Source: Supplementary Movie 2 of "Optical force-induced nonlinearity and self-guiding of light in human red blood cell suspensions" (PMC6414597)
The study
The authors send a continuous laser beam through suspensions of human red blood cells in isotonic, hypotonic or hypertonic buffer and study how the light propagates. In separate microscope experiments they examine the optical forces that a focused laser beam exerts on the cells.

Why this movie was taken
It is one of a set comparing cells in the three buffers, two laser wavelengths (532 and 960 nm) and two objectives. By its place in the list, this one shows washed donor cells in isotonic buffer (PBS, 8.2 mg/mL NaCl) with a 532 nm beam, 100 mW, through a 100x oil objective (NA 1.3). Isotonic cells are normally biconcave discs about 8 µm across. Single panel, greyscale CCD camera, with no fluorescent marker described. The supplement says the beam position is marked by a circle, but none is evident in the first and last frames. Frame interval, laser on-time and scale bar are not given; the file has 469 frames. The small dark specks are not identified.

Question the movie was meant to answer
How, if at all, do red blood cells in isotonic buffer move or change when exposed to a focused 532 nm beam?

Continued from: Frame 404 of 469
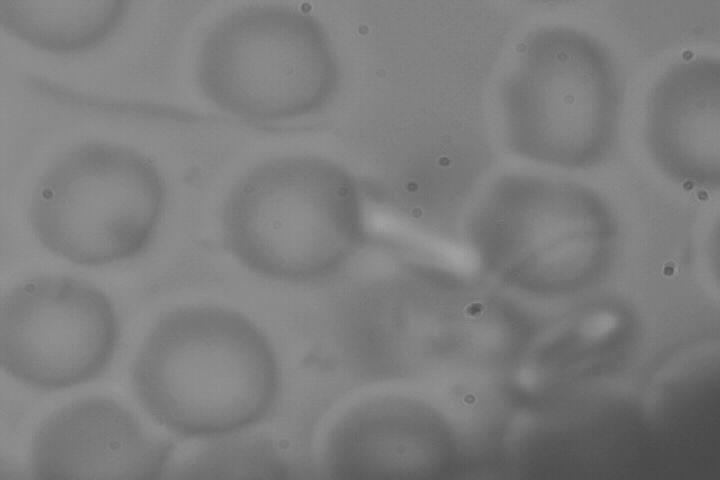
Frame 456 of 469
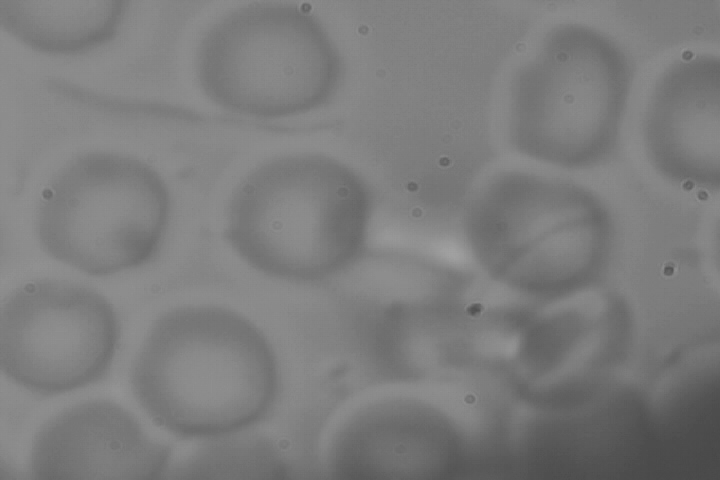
The round cell is tipping partly out of its edge-on position, so the completed turn I described at frame 404 was not a stable trapped state. Its rod dims until about frame 430; light then gathers again at the end beside the right-hand neighbour, while the other half stays dimmer. A pale face with a curved dark margin opens beside the blurred cluster. A disc that twists or tilts unevenly would guide light well only where it stays upright, and this needs no haemoglobin loss.

The folded cell beside the dark stack also opens: from about frame 430 its bright ends stretch into pale bands around a dark oval, probably a tilted face or thick fold. In the blurred mass, curved margins and a bright patch sharpen, further favouring displaced but intact cells over lysis.

The left neighbour still creeps inward and a smaller trailing knob reappears, so any release there was incomplete or a new contact formed. The right-hand neighbour's line tightens and runs from rim to rim, as a fine crease or a fibre crossing the cell would. The cell above it shifts slightly outward, arguing against uniformly inward flow. The strand slides past its nearly stationary cell, supporting a separate fibre.

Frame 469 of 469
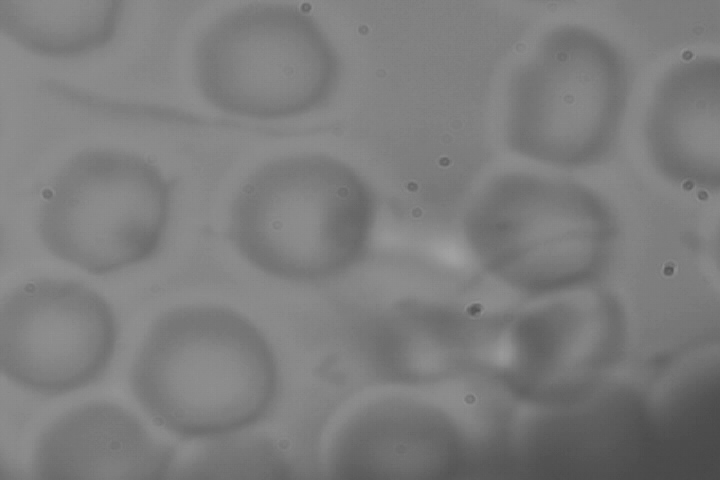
The central cells are still reshaping as the movie ends, so the cluster has not reached a stable trapped arrangement. The right-hand neighbour's single sharp line gives way, by about frame 460, to flatter, fainter lines, one of which reaches its rim. If these are membrane folds, bending is being redistributed across its spectrin-supported membrane rather than fixed as a permanent kink; a fibre moving against the cell could also do this. The round cell's pale face loses its clear lower margin, but its streak stays as bright as before at the end beside that neighbour, so part of the disc is probably still upright. In the blurred mass, a bright patch becomes more distinct between darker margins, and the folded cell's dark oval narrows, again suggesting intact cells changing tilt or depth.

The left neighbour creeps slightly inward and its knob fades again; most outer cells hardly move.

Overall, the movie shows local gathering, folding and repeated reorientation without clear lysis. An optical gradient force is the likeliest cause close to the cluster, but cells more than a diameter away also drifted inward, so flow probably contributes. With no visible beam marker or laser-off comparison, adhesion and heating cannot be excluded.

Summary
Human red blood cells are flexible bags of concentrated haemoglobin, with surplus membrane supported by spectrin-actin, so they can fold without changing volume. Most begin as pale-centred discs; one central cell already looks crenated (frame 1). By frames 19–61, three central cells converge and overlap. The middle cell turns edge-on or folds around frames 89–101, then refolds and opens repeatedly through frame 217. The round cell above joins by frames 227–237. The upper cell loses its outline after about frame 249, probably by tilting or moving along the beam axis, while outer cells step inward together. The crenated cell turns into an edge-on rod beside the dark stack (about frames 287–391) before opening. The round cell tips from about frame 342, becomes a bright, edge-on bar by frames 386–404, then tilts partly out after about frame 421. By the end the left neighbour has moved inward by about two-thirds of a cell diameter and the right-hand one by nearly half, whereas one cell to the lower left has not moved. Most distant cells keep their disc shape. The cluster is still reshaping at frame 469.

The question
The movie answers this partly. Near the centre, cells converge (frames 19–61), fold and overlap (101–217), draw in a fourth cell (217–237), and turn edge-on reversibly (287–456). No cell visibly bursts, but haemoglobin loss from the blurred cells cannot be excluded. Local convergence and edge-on turning fit optical gradient forces and torque; a single beam is expected to hold a disc with its plane along the beam (PMC9867239). Loss of outline fits the strong scattering force that the paper's supplement describes for 532 nm light. In the paper's 960 nm isotonic movie, cells also gather and fold at the marked beam, so strong haemoglobin absorption is probably not required. This movie alone does not establish the cause: the beam position and on-time are not visible, there is no laser-off control, and inward drift of cells more than a diameter away suggests added flow.

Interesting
First, edge-on alignment does not last: the round cell's rod is complete by frame 404, but by frame 456 a face has opened and only one end stays bright. Several cells may be competing for one trap. I am fairly sure of the reorientation, unsure of the cause. Trapping one isolated cell, with depth imaging and recorded beam position, would test this.

Second, the inward motion of outer cells is fastest (about frames 245–262) just as the upper cell loses its outline. A cell driven along the beam may pull fluid in behind it; confidence is moderate for the timing, low for the mechanism. Tracer beads and laser on/off cycles would separate this from heating.

Third, the right-hand neighbour carries a fine line from about frame 112 to the end, running past its rim by frame 217, and the left neighbour's trailing knob draws into a stalk at frame 397, goes, and briefly returns. The first could be a crease or a fibre, the second a glass attachment, tether or fold; confidence is low on mechanism. Interference reflection imaging on passivated glass would help distinguish them.

